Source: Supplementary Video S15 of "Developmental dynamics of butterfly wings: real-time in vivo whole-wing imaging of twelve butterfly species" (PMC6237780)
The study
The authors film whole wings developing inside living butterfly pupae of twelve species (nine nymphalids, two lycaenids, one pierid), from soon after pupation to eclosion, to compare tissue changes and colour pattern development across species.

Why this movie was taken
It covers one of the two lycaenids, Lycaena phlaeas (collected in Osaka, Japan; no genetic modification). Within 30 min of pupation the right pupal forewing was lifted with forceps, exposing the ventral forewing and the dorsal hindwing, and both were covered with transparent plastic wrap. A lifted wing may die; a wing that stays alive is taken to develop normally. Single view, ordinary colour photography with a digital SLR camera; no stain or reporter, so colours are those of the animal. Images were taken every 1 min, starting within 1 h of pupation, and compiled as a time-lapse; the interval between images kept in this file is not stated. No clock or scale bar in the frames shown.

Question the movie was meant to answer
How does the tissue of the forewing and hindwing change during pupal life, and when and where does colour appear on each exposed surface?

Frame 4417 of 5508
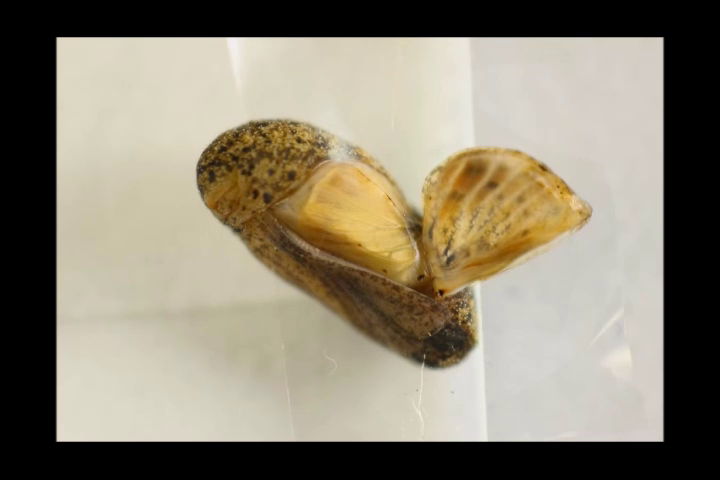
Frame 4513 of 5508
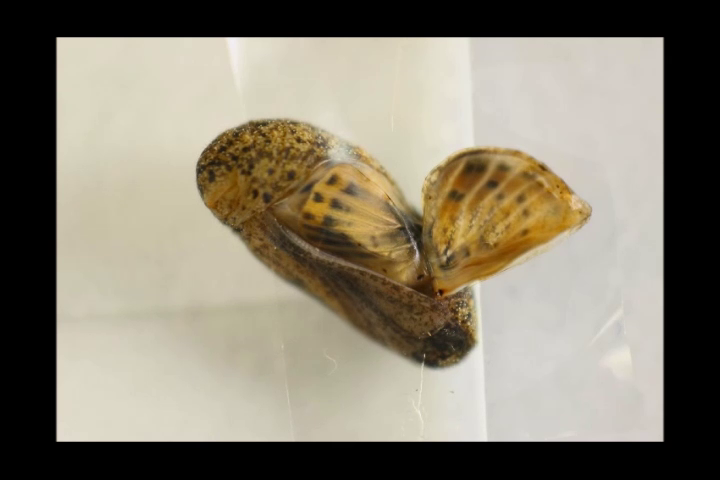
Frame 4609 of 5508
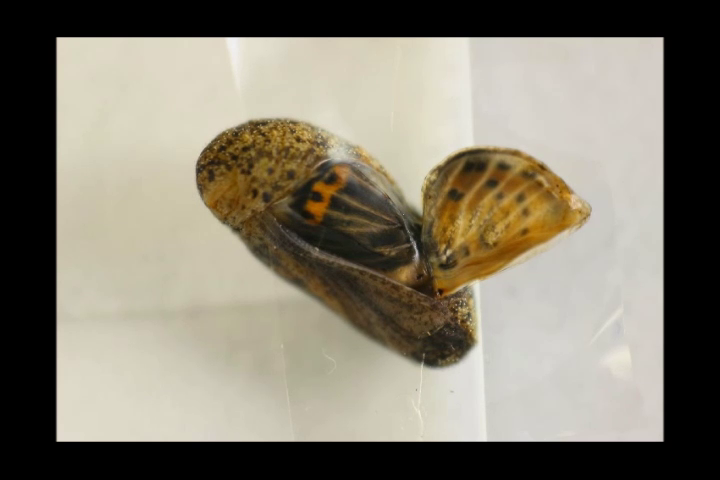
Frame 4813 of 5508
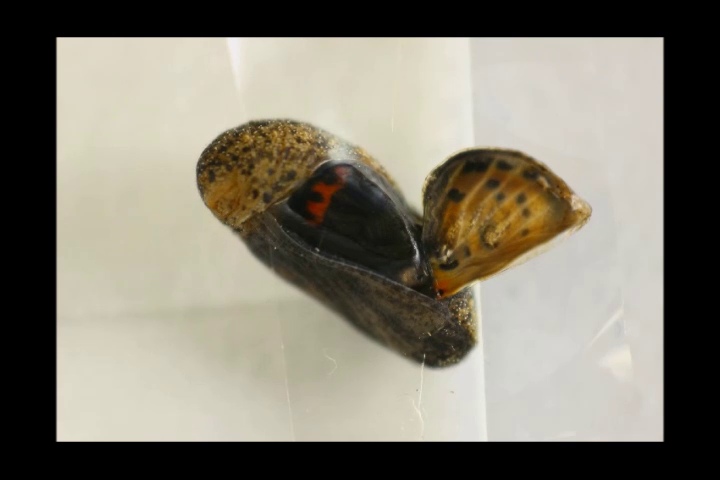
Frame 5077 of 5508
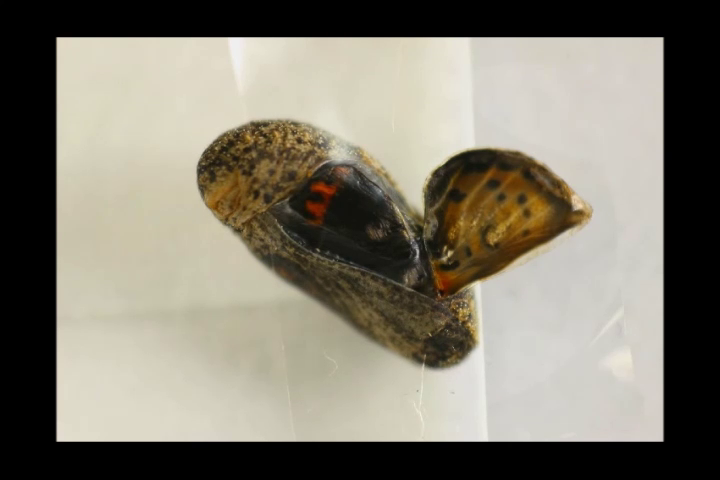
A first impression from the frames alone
A spotted melanin pattern appears briefly in a field that ends uniformly black. Seen: at frame 4513 the hindwing has discrete dark spots between veins, both on the outer side of the future band and in a row inside it, with small extra spots toward the base. By 4609-4711 all but the outer ones merge into a uniform black field. The dark field is therefore built from separate foci, and the adult surface hides this. Inference: the foci may be remnants of an ancestral or ventral-type spot layout that starts melanin early, with a later ground-wide melanin programme covering them. Established: some adult L. phlaeas carry blue spots just inside the dorsal hindwing band (form caeruleopunctata). The inner foci lie in about that place, so they could mark the same positional cells. That link is a guess.

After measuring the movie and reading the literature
Black copper-butterfly hindwing starts partly as spots
In two small copper pupae the black upper hindwing did not darken evenly: a row of spots just inside the orange band, a strip along the rear edge and a patch at the hinge darkened first, then spread and joined into one black field within a few hours.

Whether these spots lie on the dorsal sheet cannot be proved from a single view, and one test for it failed to decide. What is seen is the order of darkening.

In 2 of 2 small copper pupae filmed from the dorsal hindwing, dark foci appear between veins on both sides of the future orange band while most of the wing is pale. All 8 inner foci measured (3 in S15, 5 in S16) become half dark before every midfield and vein point measured in the same animal: 4471-4491 against 4531-4581 in S15, and 4601-4611 against 4681-4751 in S16. Separate dark areas rise to 10 or 11 and fuse into one. At roughly two minutes per frame, inferred from figure labels, the lead over the midfield is 1.3-3.3 h and 3.7-5 h. Drift and splicing do not explain this.

The first reader's account needs narrowing. The black is not built from spots alone: a continuous rear strip is as early as the foci (median 4471 in S15 and 4621 in S16), and the hinge is as early or earlier. Along 6 of 6 lines from focus to hinge, darkness closes in from both ends, so a separate ground-wide programme is not needed. Vein stripes remain pale at 4611.

The inner row is probably dorsal: its outer edge becomes the edge of the orange band, and four of five S16 foci are 77-92% darker than their surround. The fifth (47%) and the S15 foci (39-57%) are less decisive. A fainter mid-wing spot appears and vanishes in both animals. It could be ventral pigment seen through: its edge sharpness overlaps that of the foci.

The Z. maha hindwing, mapped the same way, has margin, marginal spots and hinge early and centre last, with no inner row. So centre-last filling is not unique to L. phlaeas, while the inner row is absent in the one other lycaenid animal mapped.

The source paper already has the main point. Its text names black spots at the proximal side of the red area, Fig. 9 shows them filling in, and Fig. 12 draws the proximal mark growing into a wedge. It describes merging black islands in J. orithya. Z. maha forewing spots also emerge in order.

Left as new are timings, closure from both ends and the mid-wing spot. Ancestry and the blue-spot link are untested; no blue was seen there late in either animal. Photographing separated sheets at the spotted stage would settle the mid-wing spot.

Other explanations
1) Ventral spots seen through the wing. For: the mid-wing spot is fainter than most inner foci (25% and 31% darker than surround), as are two S15 satellite dots (22% and 35%). Against for the main row: darkness, width, continuity with the final black. An edge-sharpness test did not separate the two: mid-wing 0.35 and 0.29 per px, inner foci 0.24-0.59. About 0.12 for the main row, about 0.5 for the small spots.
2) Ancestral or ventral-type spot layout followed by a separate ground-wide programme. For: one focus per space between veins. Against: in 6 of 6 lines darkness grades in from both ends, with no uniform second onset; rear strip and hinge are early and not spots; Z. maha shares margin-and-hinge-first, centre-last without an inner row. No marker or ancestry test possible. About 0.15.
3) Foci mark the cells of the blue spots of form caeruleopunctata. No blue at those sites in late frames of either animal, but colour there may need dry scales or another angle. Untested; about 0.1.
4) Drift, splice or compression artefact: under 0.02 (plus repetition).
5) Effect of the forewing lift: both animals were operated, no unoperated hindwing exists; about 0.05.

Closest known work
PMC6237780 (source, opened) is nearest: it describes and draws the proximal black spot in L. phlaeas, and describes merging islands in J. orithya. Left as new: only the measured timing, the convergence from both ends, and the brief mid-wing spot.
PMC8320941 (opened in passages): ordered emergence of black spot arrays on the Z. maha ventral forewing; there the spots stay visible in the adult.
PMC9164424 (opened in passages): Dll and sal in pierid spots and, as background, Dll in nymphalid background brown; no masking time course in those passages.
PMC3931798 (search result only): J. orithya hindwing time-lapse. PMC7598249 (search result only): nymphalid hindwing discal spot diversity.
No paper on L. phlaeas hindwing pigment order or caeruleopunctata development appeared in the searches.

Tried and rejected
Drift or splice (rejected). Uniform second darkening of the ground (not seen in 6 of 6 lines). Edge sharpness as a dorsal/ventral test (no separation). Residual blue at foci (none seen in 2 of 2). Z. maha as a second case of an inner row (absent, 0 of 1). A pale pleated hinge patch before eclosion (both animals) is late and was not pursued.

